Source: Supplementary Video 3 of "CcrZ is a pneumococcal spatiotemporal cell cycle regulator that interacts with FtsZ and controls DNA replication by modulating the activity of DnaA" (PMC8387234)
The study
The authors study CcrZ, a protein of previously unknown function conserved in most Firmicutes, in the bacterium S. pneumoniae (pneumococcus). They use gene silencing, depletion, fluorescent fusions and live imaging to ask what it does and where it sits in the cell.

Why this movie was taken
It is part of the basic description of where CcrZ is found in living cells without depletion. The double-labelled strain carries msfGFP-CcrZ (green) and FtsZ-mCherry (red). FtsZ is the tubulin-like protein that forms the Z-ring used in division; the paper says the FtsZ-mCherry fusion does not affect growth or morphology. Both signals are overlaid on phase contrast (grey; cells look dark). Single panel, with the two labels printed at the top. Cells grow on a pad at 30 °C, one image every 10 min; the printed clock (hours:minutes) runs from 00:00 to 03:10. Scale bar 3 µm.

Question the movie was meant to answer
Where are CcrZ and FtsZ in the cells over time, and how do their positions compare as the cells grow and divide?

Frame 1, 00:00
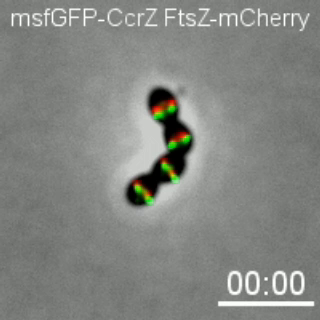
Pneumococci are ovoid cocci that divide along one fixed axis, so sisters that stay attached form chains. FtsZ polymerises into a ring under the membrane at midcell and organises the machinery that builds new wall and then the septum. From other work in pneumococcus, new FtsZ rings begin moving out from the old ring early in division, together with MapZ, toward the equators of the two future daughters, and the remaining septal FtsZ leaves before the septum has closed (PMC6386697, PMC8687745). CcrZ has no known role here; following it alongside FtsZ will test whether it belongs to the division site and whether it arrives, stays and leaves with the ring.

The chain has four linked cell bodies, each a little under 1 µm wide, and each already carries one FtsZ band across its middle. CcrZ forms a matching band in every cell, brightest where the band meets the cell edges, as expected for a membrane-associated ring seen side-on. The narrow waists between cells lack both proteins, so these older division sites have probably been vacated and the next round is set up at the new equators. CcrZ is displaced from FtsZ by about 0.13 µm in much the same image direction despite differing cell orientations, which suggests channel misregistration or drift rather than separate rings. Co-localisation does not yet show binding or which protein recruits the other.

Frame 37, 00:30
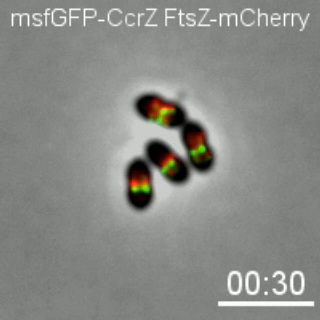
The cells grow lengthwise while both proteins hold a single midcell ring, and then three of the four begin dismantling it for the next round. Each body lengthens, the lowest from about 1.1 to 1.6 µm with little change in width, as expected if new wall is inserted near midcell. Up to 00:20 CcrZ stays with FtsZ in every cell. By 00:30 the upper two cells are pinched at midcell and their FtsZ has spread into both halves, probably in transit toward the future daughter equators. CcrZ there remains strongest near the waist, with weaker signal beyond it. Allowing for the channel offset, more than half of the CcrZ signal lies within about 0.15 µm of the waist against just over a third of the FtsZ, so much of the CcrZ may leave later. The third cell is starting too, with weak FtsZ in its lower half and CcrZ almost all at midcell; the lowest keeps a midcell band.

When the third cell turned its ring parallel to the offset, the two bands overlapped almost fully, supporting misregistration. Between 00:20 and 00:30 the chain also came apart below the second cell, and the third cell drew away from the lowest one, probably as hydrolases such as LytB, which separates pneumococcal daughters (PMC4633669), cut old shared wall under growth strain.

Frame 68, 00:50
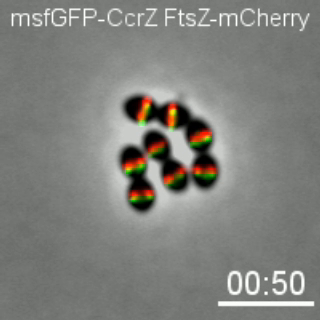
All four cells finish handing the division machinery to their daughters, so eight bodies now each carry one ring of FtsZ and one of CcrZ, while the new waists have lost both. The upper two cells led: by 00:40 both proteins already banded their daughter equators. The lower two were caught midway, deeply pinched, with CcrZ shrunk to a spot at the waist, as expected of a ring narrowed by the closing septum, while bands were forming at new equators. The third cell's lower daughter had its band while its upper daughter held only faint FtsZ, so sisters need not assemble in step.

Some FtsZ also remained at those waists, displaced from the CcrZ spot in the usual offset direction. With the offset allowed for, the waists at 00:40 held about 30-40% of the cell's CcrZ signal but only about 15% of its FtsZ, which supports a later departure for much of the CcrZ, though a 10 min interval cannot time it. Bands lying nearly along the offset in the top pair overlap almost fully, again supporting misregistration. CcrZ thus probably travels with the division machinery, though what recruits it remains unknown.

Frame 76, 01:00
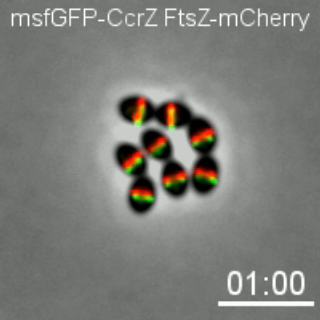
The eight daughters are in the growth phase between ring assembly and constriction. Each keeps one FtsZ band and one CcrZ band spanning its midcell, and no cell pinches or sends either protein to new sites. Most bodies lengthen by roughly 0.1 µm with little widening, consistent with continued wall insertion around a ring that is still wide open. The inner upper cell's FtsZ band now looks somewhat stronger, perhaps because a late-assembling ring is still recruiting subunits.

As they grow, linked cells probably push on one another and pivot. The left cell and the lowest cell on the right visibly turn, and in both, the two bands turn with the cell and stay across its long axis. Both proteins therefore seem held at a site fixed within the cell. CcrZ stays with FtsZ well before constriction, so its presence is not limited to septum closure. The offset keeps its image direction as cells turn, again favouring misregistration.

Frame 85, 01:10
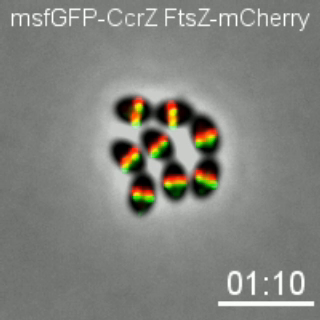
The eight cells are still in the growth phase, and CcrZ becomes more prominent at rings that have not begun to close. Several bodies lengthen again by about 0.1 µm with little widening, and linked neighbours shift apart, the left cell outward and the inner lower cell away from its sister. None shows a clear midcell pinch, and both proteins still span the cell width.

CcrZ brightens in most bands, most clearly in the inner upper cell, where it had been dim beside FtsZ. New rings are probably still recruiting CcrZ as they mature, although a change in focus or display scaling could brighten many cells together. In the lowest cell CcrZ is strongest at the two cell edges, supporting a peripheral ring rather than a disc.

Weak CcrZ signal in the lower halves of the inner lower cell and its right neighbour may be an unbound pool or background; it forms no new band, so relocation has not started.

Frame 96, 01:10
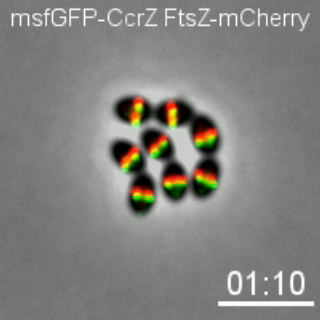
The eight cells show no new growth, pivoting, constriction or protein relocation, because the clock still reads 01:10 and this is the same 10-minute sample held on screen. Each cell keeps its single midcell band of FtsZ and of CcrZ, unchanged in position and brightness. The stillness therefore says nothing about how stable the rings are: in pneumococcus itself, FtsZ filaments have been seen to treadmill around mature septal rings at about 30 nm/s and to last only about 17 s (PMC6386697), and any such turnover here would go unseen. Nor can it test whether the CcrZ rise at 01:10 was real recruitment or a change in focus or display; that needs the next time point, where the signal should hold or grow if the rings are still maturing.

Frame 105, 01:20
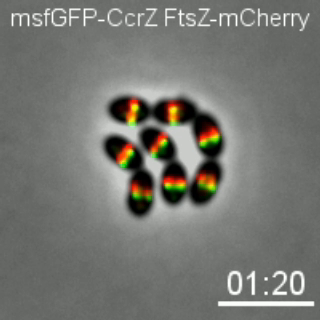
The eight cells speed up their elongation, and a few rings begin to loosen, probably the first step toward the next handover. Bodies gain about 0.1-0.2 µm in length with little widening, against roughly 0.1 µm in the previous interval, most clearly the lower right, second upper and left cells, so wall insertion continues while most rings still span the cell.

In the lower right cell, FtsZ changes from a sharp band to a broader patch with faint signal toward one pole, and the second upper cell gains a faint FtsZ haze on both sides of its band. Some filaments may be leaving midcell, although ring tilt or a focus change could also blur them. In the lowest cell, which may be starting to pinch, both proteins dim and FtsZ becomes uneven across the width. CcrZ remains with FtsZ throughout, and no daughter equator yet carries a band.

CcrZ fades a little, by about 15% overall and most in the lowest cell, but stays about 40% above its level at 01:00. Part of the rise at 01:10 was therefore probably recruitment to maturing rings, and part may have been focus or display.

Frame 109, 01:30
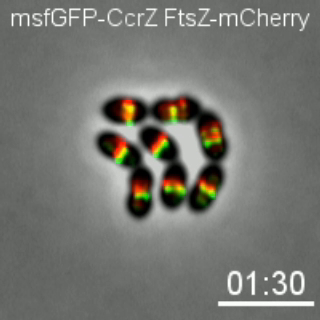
The handover begins in four of the eight cells. In the second upper cell, which now shows a slight midcell notch, FtsZ leaves its tight band for both halves and forms a weaker second band on one side, while CcrZ stays mainly as a narrow midcell band: about 60% of its signal lies near midcell, against about 40% of the FtsZ. The channel offset runs along this ring, so it cannot easily explain a difference along the cell axis. This strengthens the case that most CcrZ leaves after FtsZ.

In the upper right cell, however, both proteins spread into several weak stripes, and in the lower right cell faint bands of both flank a sharp midcell ring, CcrZ as clearly as FtsZ. Some CcrZ therefore probably moves out with the first FtsZ, much as FtsA and EzrA leave in nascent FtsZ rings in pneumococcus (PMC6386697).

The lowest cell is now clearly pinched, with CcrZ at the waist and diffuse FtsZ extending into both halves, probably while the septum closes. The other cells keep midcell bands, and several elongate by about 0.15 µm, so timing differs even among close relatives.

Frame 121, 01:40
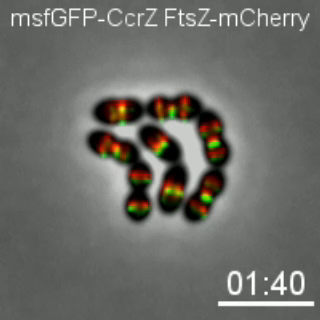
The division machinery now moves to the daughters across most of the group, about an hour after the last handover, at different stages in different cells. The lowest cell has finished: its waist holds neither protein, and each half carries its own FtsZ and CcrZ bands. The second upper, upper right, lower right and left cells are now clearly pinched, with FtsZ at or near both daughter equators. In the first three, the waist holds about 40% of the cell's CcrZ but only about 20% of its FtsZ; CcrZ there forms a small spot, as expected of a ring narrowed by the closing septum, with weaker CcrZ at the new equators.

This supports a later departure for much of the CcrZ, but some FtsZ remains at those waists, so the difference is in proportion, and the left cell hardly shows it. The lowest cell's waist held CcrZ ten minutes ago, so the final exit can be quick.

The upper left, inner upper and inner lower cells remain barely or not pinched; their bands are broader or weaker, perhaps as transfer begins. In the upper right and lower right cells, the weak side stripes of 01:30 have given way to daughter bands that carry both proteins, so a minor share of CcrZ probably did move out early with FtsZ.

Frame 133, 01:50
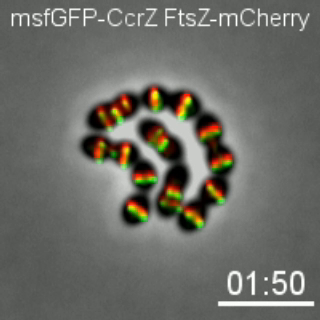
Most of the group completes the handover: the second upper, upper right and lower right cells now each consist of two daughters with one strong FtsZ and CcrZ band apiece. Their waists held roughly 40% of the CcrZ ten minutes ago and now hold almost none, so this late share left within one interval, probably released to the new equators as the septum finished closing. The left cell is a step behind, with banded daughters but a small CcrZ spot and faint FtsZ still at its deep waist. The upper right cell's waist instead keeps a trace of FtsZ with little CcrZ, too faint to say which protein leaves last there.

The upper left cell is now pinched, with both proteins at its new equators and at the waist, where the share of CcrZ again exceeds that of FtsZ. The two inner cells are just starting, their bands split unevenly around midcell, with CcrZ and FtsZ split in much the same way.

The daughter bands are sharper and brighter, as expected if rings are condensing, though focus may contribute. The lowest cell's daughters pivot apart, perhaps separating.

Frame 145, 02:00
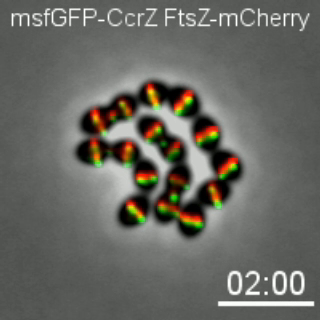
The last two undivided cells, the inner pair, catch up in one interval, so all sixteen daughters now carry an FtsZ band. Both inner cells go from little or no pinch to a deep waist in ten minutes, so constriction is fast once under way. Their uneven bands at 01:50 are better read as the old midcell ring plus one daughter's ring forming early. The old ring has now shrunk to a waist spot while the second daughter has gained its band, so sisters again assemble out of step.

In the inner lower cell the waist spot is strong CcrZ with little FtsZ, and the late-assembling upper daughter has FtsZ but only weak CcrZ. This favours FtsZ leading and much CcrZ following as the septum closes. The upper left cell's waist, however, still holds both proteins, so the lag varies.

The left cell's waist is nearly empty and the upper right cell's has lost its residual FtsZ, as expected when division finishes. The upper right daughters also shift apart.

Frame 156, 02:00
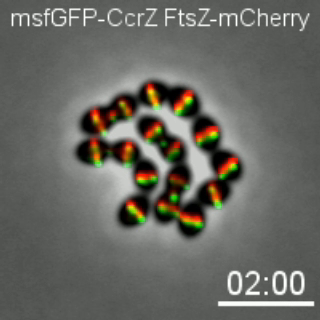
The sixteen daughters show no further division, growth or protein movement, because the clock still reads 02:00 and this is the same 10-minute sample held on screen. Every FtsZ and CcrZ band keeps its place and brightness, and the CcrZ spot at the inner lower cell's waist is unchanged. Its persistence therefore does not show that CcrZ lingers at a closing septum.

The next sample can test the proposed order. If CcrZ follows FtsZ as the septum closes, that waist spot should shrink or vanish while CcrZ strengthens in the upper daughter, where FtsZ already forms a band but CcrZ is weak. The inner upper and upper left waists should also empty. If the spot instead stays after the daughters are fully pinched apart, its CcrZ would be more likely a remnant left at the old division site than protein in transit.

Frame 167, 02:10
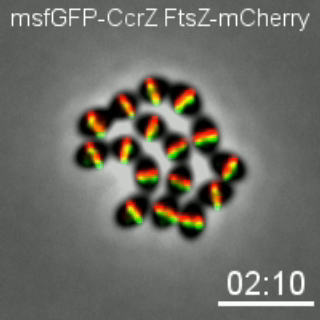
The second round of handover is now complete: all sixteen daughters carry one FtsZ band and one CcrZ band, and the last waists have emptied. The inner lower cell passes the proposed test. Its CcrZ waist spot is gone, and the upper daughter, which had FtsZ but little CcrZ, now has a clear CcrZ band, though a weaker one than most. The spot was therefore no lasting remnant, and the timing fits CcrZ moving to the new equator as the septum closes. The frames cannot show that the same molecules moved, since new or unbound CcrZ could also fill the ring. FtsZ strengthens there too, so late recruitment is not unique to CcrZ.

The inner upper and upper left waists also lose their residual signals. The inner upper pair draws apart and its upper daughter pivots, its two bands turning with it, as expected if the link between them is loosening after septation. Bands become stronger and sharper in most of the late daughters, probably maturing rings, though focus may contribute.

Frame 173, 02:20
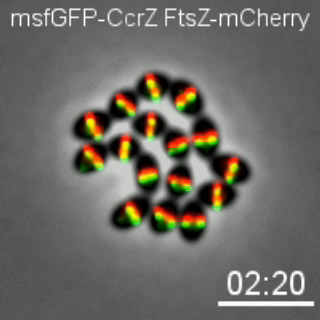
The sixteen daughters enter the growth phase of the next cycle, each holding one midcell band of FtsZ and one of CcrZ while it elongates. Many bodies lengthen, by up to about 0.15 µm with little widening, most clearly the one beneath the inner gap and the lowest left one, and no cell shows a new midcell pinch or a second band. As at 01:00, new wall is probably being added around wide-open rings.

CcrZ now separates into two brighter spots at opposite cell edges in several cells, notably the lowest right one and the far right one. This strengthens the case for a peripheral ring seen side-on, although a patchy ring or better focus could contribute.

The upper left sisters show a clearer notch between them, and the far right cell and the one below it turn by about 10-15° with both bands turning along, probably from growth strain and loosening links. Weak CcrZ beside some bands remains unorganised, so relocation has not begun.

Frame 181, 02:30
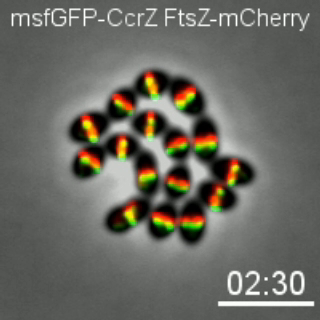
The most advanced cells begin the third handover, about an hour after the second began, while most of the sixteen are still elongating around one intact ring. The lowest left cell leads. It lengthens by roughly 0.2 µm, begins to narrow slightly near midcell, and its straight bands become an uneven wedge with faint FtsZ and CcrZ in the outer half, where a daughter equator will form. The brightest CcrZ is still near midcell, so only a minor share has probably moved, and this cell does not show which protein leads. The cell beneath the inner gap also gains weak signal from both proteins below its band, perhaps the same first step.

The cell below the far right one pivots, and its band turns with it and becomes patchier, either from tilt or early loosening.

The paired edge spots of CcrZ at 02:20 are now mostly continuous bands, so they gave weaker support for a peripheral ring than I suggested; focus or changing patches could explain them.

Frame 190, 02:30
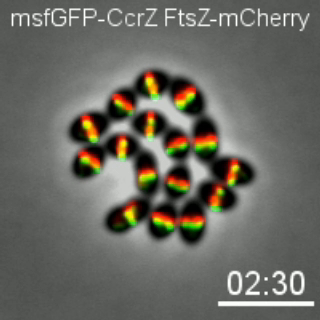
The sixteen cells show no further growth, pivoting or protein movement, because the clock still reads 02:30 and this is the same 10-minute sample held on screen. The unchanged wedge of FtsZ and CcrZ in the lowest left cell therefore does not mean its handover has paused.

The next sample can test whether the third handover has really begun. If so, the faint signals in that cell's outer half should sharpen into a band at the daughter equator as its midcell pinch deepens; if the wedge was only a tilted ring, a single straight band should return.

The far right cell offers a second test: it has weak CcrZ in its outer half with little clear FtsZ. If CcrZ usually follows FtsZ, this is more likely an unbound pool or background, as at 01:10, and should not form a band before FtsZ does.

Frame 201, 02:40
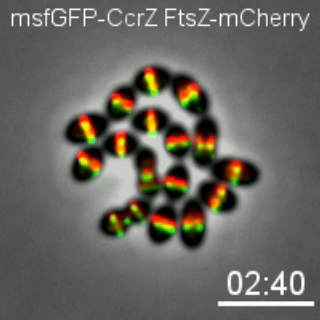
The lowest left cell carries out most of its handover in one interval, passing the test set at 02:30. Its slight narrowing becomes a deep pinch, and both daughter equators now carry FtsZ and CcrZ, so the earlier wedge was early transfer rather than just a tilted ring. A compact CcrZ spot with only faint FtsZ nearby remains at the waist, probably on the closing septum.

The cell beneath the inner gap follows and is now pinched. Its lower daughter already has a band of both proteins, while the upper half has faint FtsZ without clear CcrZ; about half of the CcrZ and somewhat less of the FtsZ is still at the waist. The upper half again favours FtsZ leading and sisters assembling out of step.

In the right cell both proteins broaden along the cell to a similar degree, with CcrZ brightest in paired midcell edge spots; in the lower right cell FtsZ broadens more than CcrZ. Both are probably early release from rings still open. The far right cell's FtsZ also spreads, but its weak outer CcrZ fades without forming a band, fitting an unbound pool or background. Most others keep one band.

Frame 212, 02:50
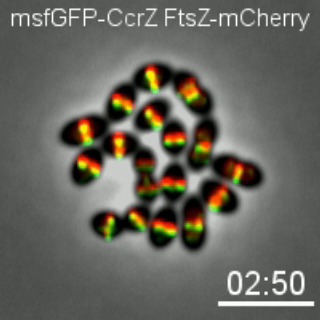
The lowest left cell finishes its handover, and the next wave of cells enters its own. The lowest left cell's waist has lost its CcrZ spot and faint FtsZ, both daughters carry stronger bands, and the two draw apart. The cell beneath the inner gap is now deeply pinched. Its upper daughter, which had FtsZ without clear CcrZ, has gained a band of both, again fitting FtsZ first and CcrZ after. A faint streak of both proteins from the waist into the lower daughter is probably the last of the old ring dispersing or in transit.

The right, far right and upper right cells now show midcell notches. In the first two, weak FtsZ lies in both halves while CcrZ stays mainly at midcell, and the lower right cell shows the same split before any clear notch. Some weak CcrZ accompanies FtsZ in the right cell's halves, so departure is not strictly sequential.

The inner upper cell pivots with its bands still across its axis; it and most remaining cells keep one ring.

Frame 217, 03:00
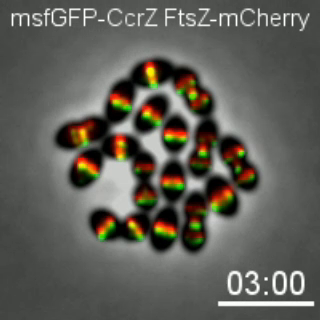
Four cells make most of their handover together in one interval. The upper right, right, far right and lower right cells go from shallow notches, or none, to deep waists, with FtsZ at both daughter equators. In the right and lower right cells, compact CcrZ at the waist outshines weak, patchy CcrZ at the new equators, while FtsZ is spread more evenly. Some FtsZ remains at these waists, so the lag is again one of proportion. The far right cell looks further along: its daughters have clear CcrZ, only a small spot remains at the waist, and the pair has swung round.

The cell beneath the inner gap has emptied its waist, and its daughters move apart. The lower daughter still has a streak running from its band toward the old septum, so I called this "the last" of the old ring too soon; filaments may still be joining the new ring, though tilt could contribute.

The left cell may be next: FtsZ spreads into one half while CcrZ stays mostly near midcell. Most others keep one ring.

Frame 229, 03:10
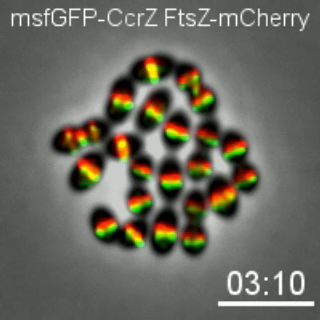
The four pairs that were mid-handover have largely finished it, and the left cell is now deep in its own. The right and far right pairs have emptied their waists, and every daughter carries FtsZ and CcrZ. CcrZ that dominated the right cell's waist is gone while its new equators strengthen, again fitting late transfer as the septum closes. The lower right pair is less even: its lower daughter has strong bands, its upper daughter weak ones, and faint haze remains between them. The upper right waist still holds both proteins in about equal share, so neither is clearly last there.

The left cell is now clearly pinched, with three bands of each protein, at midcell and at both daughter equators; CcrZ is brightest at midcell, and its share there is only modestly above that of FtsZ. The streak beneath the inner gap has resolved into one sharp, tilted band, consistent with a condensing ring, though pivoting may contribute.

Overall, CcrZ shares FtsZ's division sites and cycle; some of it moves out with FtsZ and much of it often moves slightly later. This does not establish binding or function.

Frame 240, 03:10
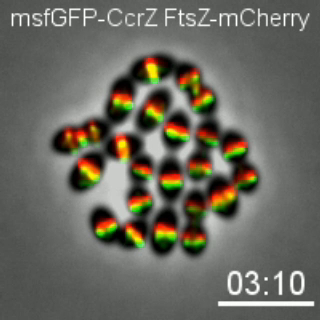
The cells show no further growth, constriction or protein movement, because the clock still reads 03:10 and this last 10-minute sample is simply held on screen. The left cell's three bands, the two proteins at the upper right waist and the faint haze between the lower right daughters are therefore handovers cut off by the end of the recording, not stalled divisions. The movie cannot show whether CcrZ leaves those sites last.

The colony ends out of step: some cells have just divided, while others still hold one midcell ring with both proteins, as expected when small timing differences accumulate over generations.

The CcrZ delay is probable but not timed. The offset between the channels stayed constant throughout and can be allowed for, but CcrZ is shown more faintly, so weak early CcrZ at new equators may fall below the display. Faster imaging could test the order. On recruitment, another movie of the study shows CcrZ losing its bands when FtsZ is depleted, so CcrZ probably depends on FtsZ; the reverse dependence is not tested here.

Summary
Pneumococci grow and divide along one axis. In each cycle FtsZ forms a midcell ring, wall is built there while the cell elongates, the ring narrows as the cell constricts, and the machinery moves to the daughters' equators. CcrZ follows this cycle. At 00:00 four linked cells each hold one band of both proteins. A first handover starts by 00:30, and by 00:50 both proteins occupy eight daughter equators and have left the old waists. The cells then elongate around open rings until about 01:20. A second handover runs from 01:30 to 02:10 and gives sixteen banded daughters. A third starts at 02:30 and is still under way at 03:10, with 22 cell bodies. Rounds start about an hour apart but become less synchronous. As cells push and pivot, the bands turn with them, so both proteins stay tied to sites fixed within the cell.

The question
The movie answers this clearly for location and only partly for order. CcrZ and FtsZ share the midcell throughout growth, well before constriction (00:00, 01:10), and both move to daughter equators (00:50, 02:10). The displacement between the bands is the same 0.13 µm in nearly the same image direction at every sample, whatever the cell's orientation, so it is channel misregistration rather than separate rings. With it removed, the two patterns nearly coincide.

Order differs in proportion. Some CcrZ moves out with the first FtsZ (01:30), but the waist of a dividing cell usually holds a larger share of its CcrZ than of its FtsZ: in 34 of 37 measurements of dividing cells, and on average about 32% against 20% once three bands are present. Cells with one open ring show no such excess. Exceptions (left cell, 01:40; upper right cell, 03:10), fainter display of CcrZ and 10-minute sampling leave the length of the lag unsettled. This movie does not test binding, recruitment or function. Elsewhere CcrZ is reported to bind FtsZ (PMC9135335), and another movie of the study shows CcrZ losing its bands when FtsZ is depleted.

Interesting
First, CcrZ often remains as a compact waist spot after much FtsZ has moved, clearest in the inner lower cell at 02:00; the spot is gone by 02:10. In pneumococcus FtsA and EzrA leave with FtsZ, while SepF and ZapA stay at the septum until late (PMC8687745); CcrZ looks intermediate, perhaps held by late septal proteins. Confidence is moderate. Imaging every minute, with fluorophores swapped and a septal synthesis marker added, would test it.

Second, sister equators can fill unevenly. The inner lower cell's upper daughter had FtsZ but weak CcrZ at 02:00, and the lower right pair is uneven at 03:10. Pole age or local protein supply might bias assembly, but focus could contribute. Confidence is low to moderate. Tracking pole age with MapZ in focal stacks would test this.

Third, sisters drift apart in timing: at 03:10 the upper right cell has nearly divided, while the top cell, its sister from the 01:50 division, keeps one ring. Birth size or chromosome replication state may differ. I am fairly sure of the difference, not its cause. Lineage tracking with a replication marker would test it.

